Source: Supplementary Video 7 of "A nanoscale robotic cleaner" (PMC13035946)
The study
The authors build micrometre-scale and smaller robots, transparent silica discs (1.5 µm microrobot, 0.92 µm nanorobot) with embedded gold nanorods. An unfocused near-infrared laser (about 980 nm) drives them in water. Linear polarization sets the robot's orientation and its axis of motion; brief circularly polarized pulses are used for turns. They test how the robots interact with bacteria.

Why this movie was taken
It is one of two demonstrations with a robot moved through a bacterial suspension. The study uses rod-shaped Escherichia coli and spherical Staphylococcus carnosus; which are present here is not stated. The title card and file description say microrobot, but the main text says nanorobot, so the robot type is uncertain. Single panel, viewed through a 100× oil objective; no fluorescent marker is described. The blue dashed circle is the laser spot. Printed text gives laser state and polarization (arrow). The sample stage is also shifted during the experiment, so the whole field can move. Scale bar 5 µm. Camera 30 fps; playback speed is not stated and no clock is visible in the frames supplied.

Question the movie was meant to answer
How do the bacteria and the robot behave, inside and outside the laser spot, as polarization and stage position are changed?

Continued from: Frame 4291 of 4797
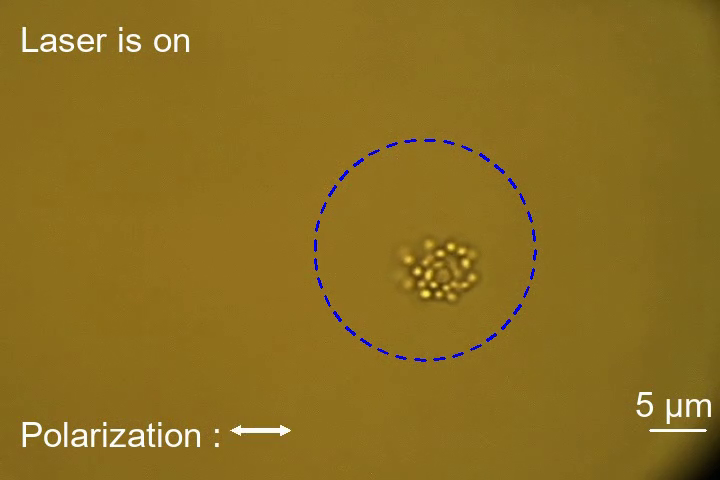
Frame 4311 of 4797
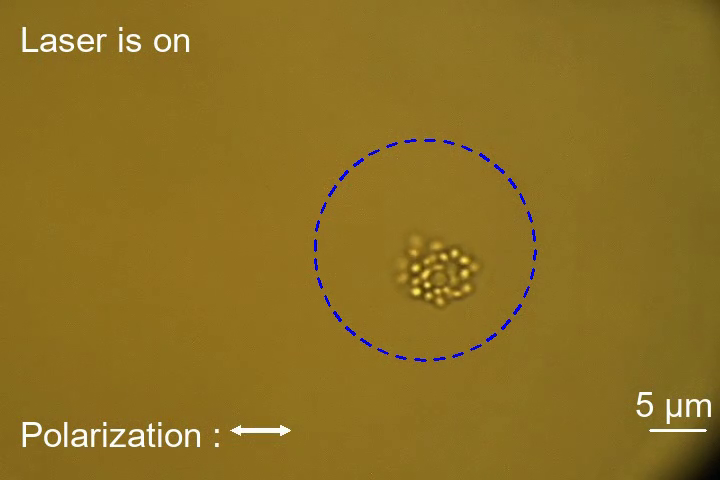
The raft is turning again, with little translation. Cocci on several sides swing about 15-20° around the robot, in the same sense as the earlier sweep of the outer layer from beneath the robot to its former leading side. The blurred cells turn about 20-25° and keep roughly the same distance from the robot, so even this loosely held layer is now being carried round, without evident stretching.

The turn proceeds at a nearly even pace, with no jump or obvious slowing. Delayed realignment after the recent polarization switch could be dragging the shell through the water, but the swing that probably began beforehand makes a persistent torque from an off-centre load or uneven flow just as plausible.

The robot moves only about 0.4 µm, and no clear free body remains for reference, so redirected towing is still undemonstrated. No cell is clearly gained or lost.

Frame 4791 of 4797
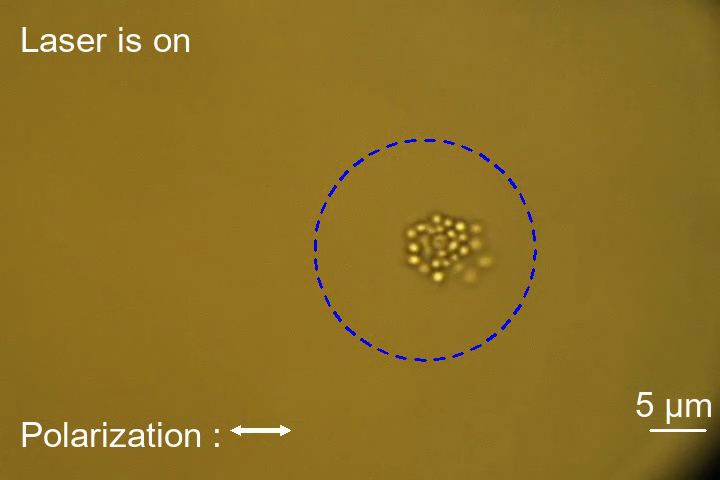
The robot tows its raft along the new course and probably gathers one more cell, while the raft keeps turning under unchanged linear polarization. It advances across the polarization axis again and again, each time being set back, over a range of about 6 µm. A faint defocused body ahead of it closes from about 17 µm to roughly 5 µm, then appears to merge into the rim. A stage shift moves raft and body alike, so this closing shows redirected propulsion, perhaps helped at the end by the pull.

On the trailing side the outer layer loosens during this run. Its farthest coccus stretches to about 5.5 µm from the robot, leaving a gap, then draws back as the raft slows. Drag strips this layer and the inward pull recovers it, without a clear loss.

The elongated body passes from one flank, beneath the robot, to the opposite flank, roughly 180° and in the same sense as before, and the blurred outer cells travel over the top to the far side. Such lasting rotation favours a persistent torque over delayed realignment. The raft finally quiets near the spot's centre. Its cargo has grown from about 15 resolved bodies at the opening to about 27. With the laser still on, whether the cells would disperse without light remains untested here.

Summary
A light-driven silica robot collects bacteria into a loose raft and tows it through the water. Times assume 30 fps playback; real speed is unconfirmed. At opening about a dozen cells, mostly cocci and probably *S. carnosus*, surround the ring-shaped robot. They slide past one another yet stay together, so an inward pull, probably flow or thermophoresis around warmed gold, holds them better than adhesion would explain. By 12 s a coccus has dropped about 6 µm behind and been drawn back. Free bodies stream past by roughly 30 µm at 13-32 s, over 25 µm at 96-103 s and at least 20 µm at 106-112 s, while the raft stays in the spot, consistent with propulsion countering stage motion. Polarization switches, each bridged by a brief circular pulse, redirect the tow. New cocci join throughout. One rod escapes by 82 s; another reaches the rim by 115 s, then fades from view by 124 s. The raft makes about four clockwise turns after 50 s. By 160 s the resolved bodies have risen from about 15 to 27, with a looser, blurred outer layer.

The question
The movie answers this partly. Inside the spot, the robot holds cocci through repeated polarization switches and tows them mainly across the polarization axis. Frames 2471-2581 show redirected towing well, because raft and free body approach each other from opposite directions. Frames 381-971, 2881-3371 and 3901-4209 show sustained towing against stage motion. The linear axis does not fix which way the robot goes: under the same polarization it runs one way at 381-971 and the other at 1761-1897. Captures are clearest at 745-769, 2249-2425 and 4185-4217. Outside the spot, bacteria mostly drift with the stage or jitter, without gathering into a raft. Because the robot always stays lit, its behaviour outside the spot is untested. The laser is on in every frame examined; in the study's companion movie of a microrobot assembling bacteria (Supplementary Video 5), a much larger raft spreads apart within seconds of laser-off, which supports a light-dependent hold. Ring size, about 1.5 µm, and the title card favour the microrobot.

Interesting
1. Towing speed seems to set how much cargo can be held. Cocci repeatedly string out or drop off the trailing side and are then drawn back (201-297, 1401-1481, 3657-3785, 4577-4640). Drag against an inward pull explains this well, and drag also limits cargo in a related light-driven microrobot; there, however, thermophoresis pushed a nanodiamond away from the heat (PMC11910605), so the direction of the pull cannot be assumed. Measuring recapture distance against speed and laser power would test it. Rods may be held less well, but with two examples confidence is low.

2. The raft turns persistently under constant linear polarization (2353-3060, 3500-4697). The turning is clear; its cause is uncertain. Around the circular pulses the shell generally turns in the displayed sense, counterclockwise at the first and clockwise at the later ones, but it often starts before them or continues long after. Undirected Brownian turning seems too weak: a sphere of the raft's size would be expected to wander by only about a quarter turn over this time. The authors report that the robot itself stays locked to the polarization, so the shell may be dragged by flow or turned by lopsided drag. Bare and loaded robots with tracer beads would separate these.

3. Rods show no sustained runs, and captured cells do not visibly struggle free. The rods may be non-motile, impaired before recording or affected by light or heat. Confidence is moderate for absent runs, low for any cause. Testing motility before and after exposure, with viability dyes, local thermometry and regrowth after laser-off release, would show whether the robot merely gathers cells or also harms them.

